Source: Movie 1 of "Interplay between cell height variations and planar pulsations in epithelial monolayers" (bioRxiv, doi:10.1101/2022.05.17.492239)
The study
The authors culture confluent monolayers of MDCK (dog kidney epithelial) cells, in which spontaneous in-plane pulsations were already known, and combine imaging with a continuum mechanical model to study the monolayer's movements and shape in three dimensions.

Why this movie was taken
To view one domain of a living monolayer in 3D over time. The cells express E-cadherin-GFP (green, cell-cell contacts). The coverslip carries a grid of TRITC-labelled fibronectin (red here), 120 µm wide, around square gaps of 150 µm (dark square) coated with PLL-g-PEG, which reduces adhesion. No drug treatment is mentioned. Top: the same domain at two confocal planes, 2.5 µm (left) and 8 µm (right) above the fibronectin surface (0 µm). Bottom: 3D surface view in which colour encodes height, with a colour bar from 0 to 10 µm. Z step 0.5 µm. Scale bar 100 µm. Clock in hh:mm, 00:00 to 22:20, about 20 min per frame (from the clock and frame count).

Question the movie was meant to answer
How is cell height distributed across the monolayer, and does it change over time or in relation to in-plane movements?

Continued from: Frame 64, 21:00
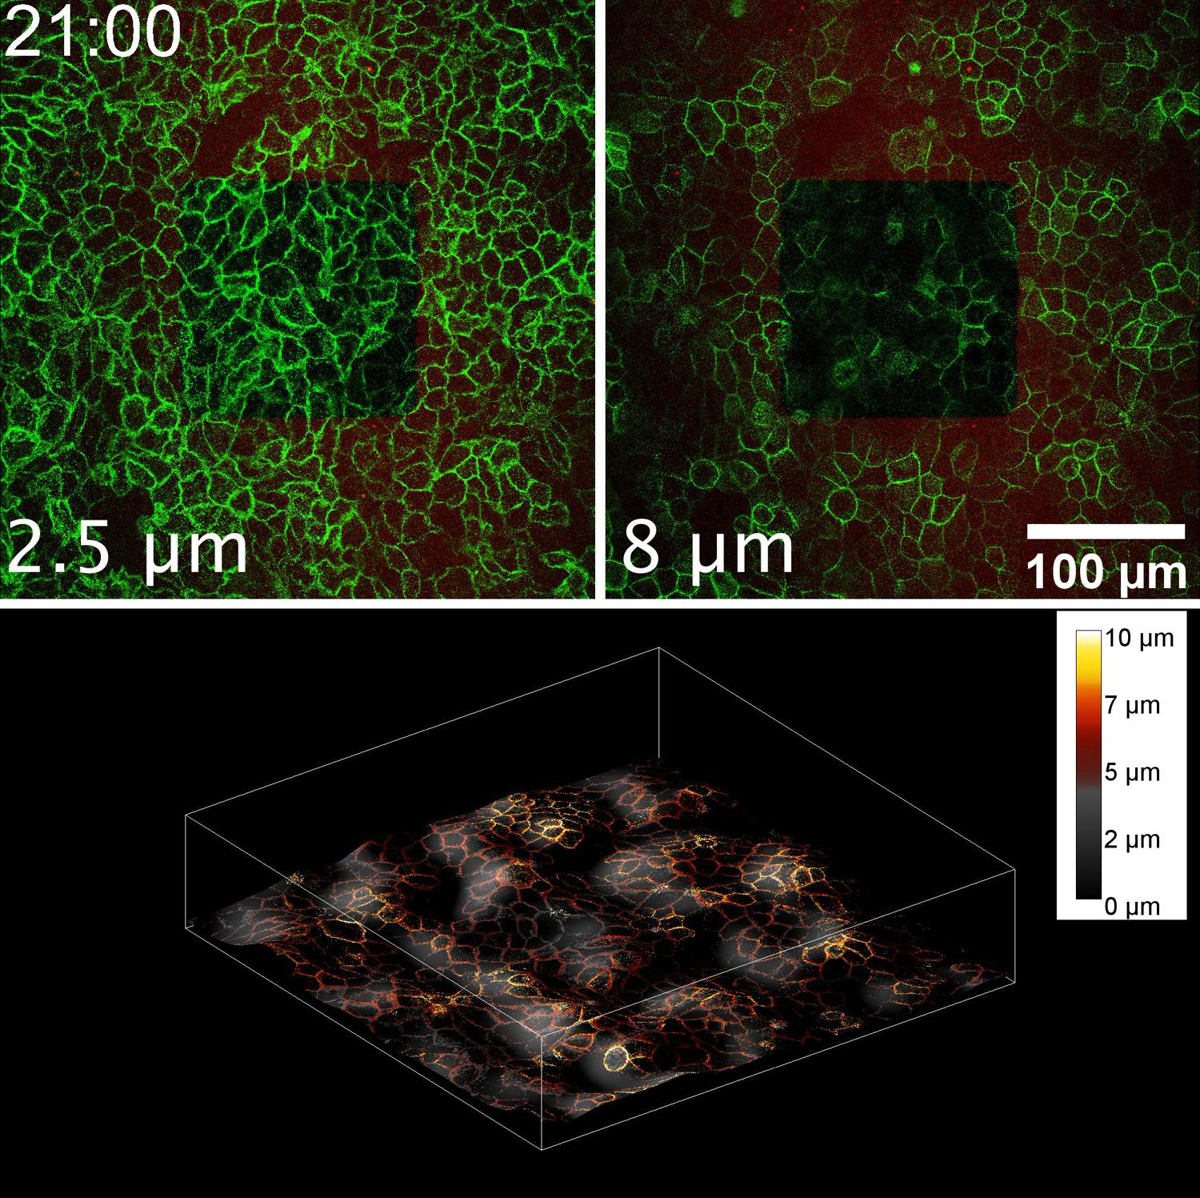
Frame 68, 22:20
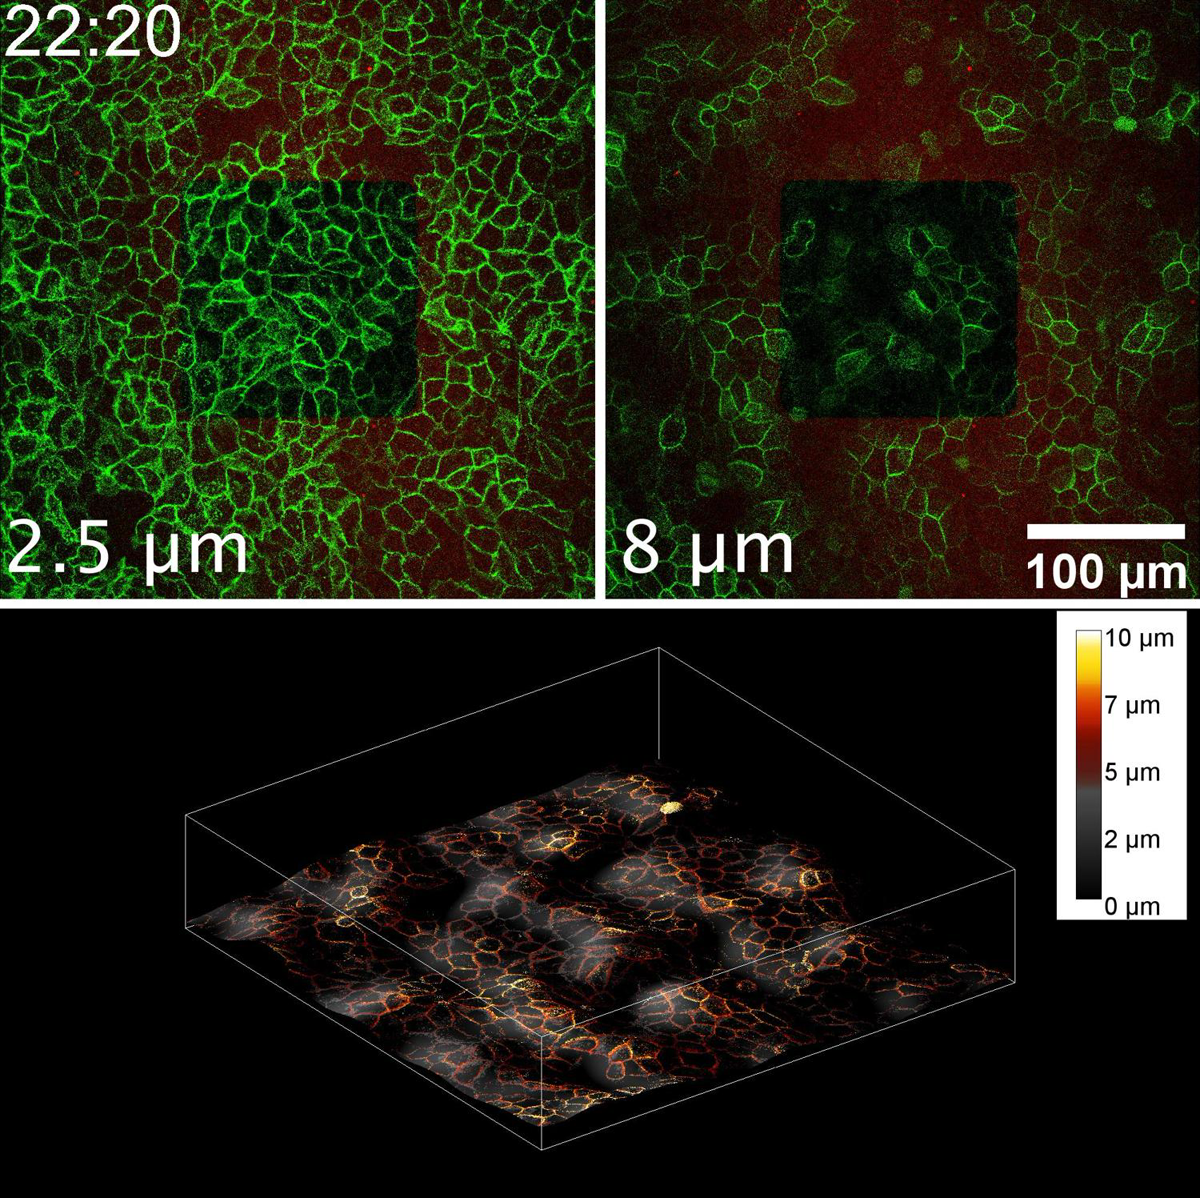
The sheet is still redistributing its height when the movie ends, and has not settled into a pattern set by adhesion. On fibronectin, the mosaic right of the square gradually thins at 8 µm to smaller groups, and tall contacts above the square become sparser. Inside, the stretched, irregular cells become more compact polygons at 2.5 µm, especially in the upper half, while a modest tall cluster persists toward the right around a new solid body. Tension there has probably eased, but only a few cells gain height, so relaxation and thickening need not coincide.

Several of the tallest single cells are dividing. Below the square, the smooth ring is replaced by two small adjacent contours at 21:20–21:40. Toward the upper right corner of the field, another ring of 21:20–21:40 becomes two daughters by 22:00, and near the square's left edge a ring at 22:00 pinches into a dumbbell at 22:20, so a cell is caught in cytokinesis. Close to the upper right pair, an E-cadherin-dense cell bright in both planes at 21:40 becomes a solid body at 8 µm, probably extruding.

Over 22 hours, height rose where tissue converged and fell where it spread, on both substrates, through one large cycle of spreading and convergence and smaller local ones. One large cycle cannot establish a regular period.

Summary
In this MDCK sheet, E-cadherin junctions link contractile cells to one another while adhesions probably anchor them to fibronectin, so local height likely reflects contractility, stretch and crowding. Tall cells and clusters are scattered over both substrates at 00:00. Until about 09:00 the imaged field slowly spreads, losing about a fifth of its cells, while patches rise and flatten within it: tissue beside the square's lower right corner is tall at 03:00, low by 06:00 and tall again by 08:20–09:40. The square's interior loses nearly a third of its cells and is almost entirely low at 08:20. From about 07:00 to 11:00 the sheet streams sideways at up to 20 µm/h. It then converges until about 13:00: cell density rises by about a third, contacts at 8 µm increase several-fold, and motion falls to about 3 µm/h. A coherent tall group forms inside the square by 15:00, shifts toward the lower right corner by 18:00 and flattens by 21:00, leaving a patchy mosaic at 22:20. Single cells add shorter peaks when they round up to divide (about 08:00 and 21:00–22:20) or are extruded.

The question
The movie answers largely. Height is uneven and dynamic: multicellular domains reach about 7–10 µm beside much lower tissue and rearrange on both substrates (compare 00:00, 08:20, 11:20, 15:00 and 22:20), so it is not fixed by adhesion, although one square cannot exclude an adhesive bias. Height is related to in-plane movement. Where tissue converged over an hour, contacts at 8 µm increased, and where it spread they fell (correlation about −0.4 between in-plane expansion and height change, against about zero when times were mismatched). Crowded regions were the taller ones (correlation about 0.7 between local cell number and 8 µm contacts), and tissue was tallest about an hour after converging fastest. The coupling is loose: the interior converged at 10:20–11:20 with little height gain, and rose by 15:00 with little convergence. Contacts at one plane stand in for height, volume was not measured, and one large cycle gives no period.

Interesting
First, the sheet is taller late than early at similar density: the square holds about as many cells at 22:20 as at 00:00, yet more than twice the contacts reach 8 µm. Cells may have grown in volume or become more columnar as the epithelium matured. I am moderately sure of the difference but not its cause, since focus drift or brighter E-cadherin could contribute; volume-filling dyes and a substrate reference would test it.

Second, flow nearly stops as density recovers and the sheet thickens. Crowding triggers jamming in other epithelia (PMC12918956), yet the sheet flowed at a similar density early on, so stronger junctions or adhesions may also be needed. Diluting density by stretch, or weakening junctions, would distinguish these.

Third, rosettes form around probable extrusions at 07:00, 15:20 and 18:40, often within tall patches. Extrusion might locally seed constriction, or crowding might cause both. Extrusion is fairly likely, but a causal role is speculative; caspase and myosin reporters, plus laser-induced single-cell death, would test whether neighbours' height follows.

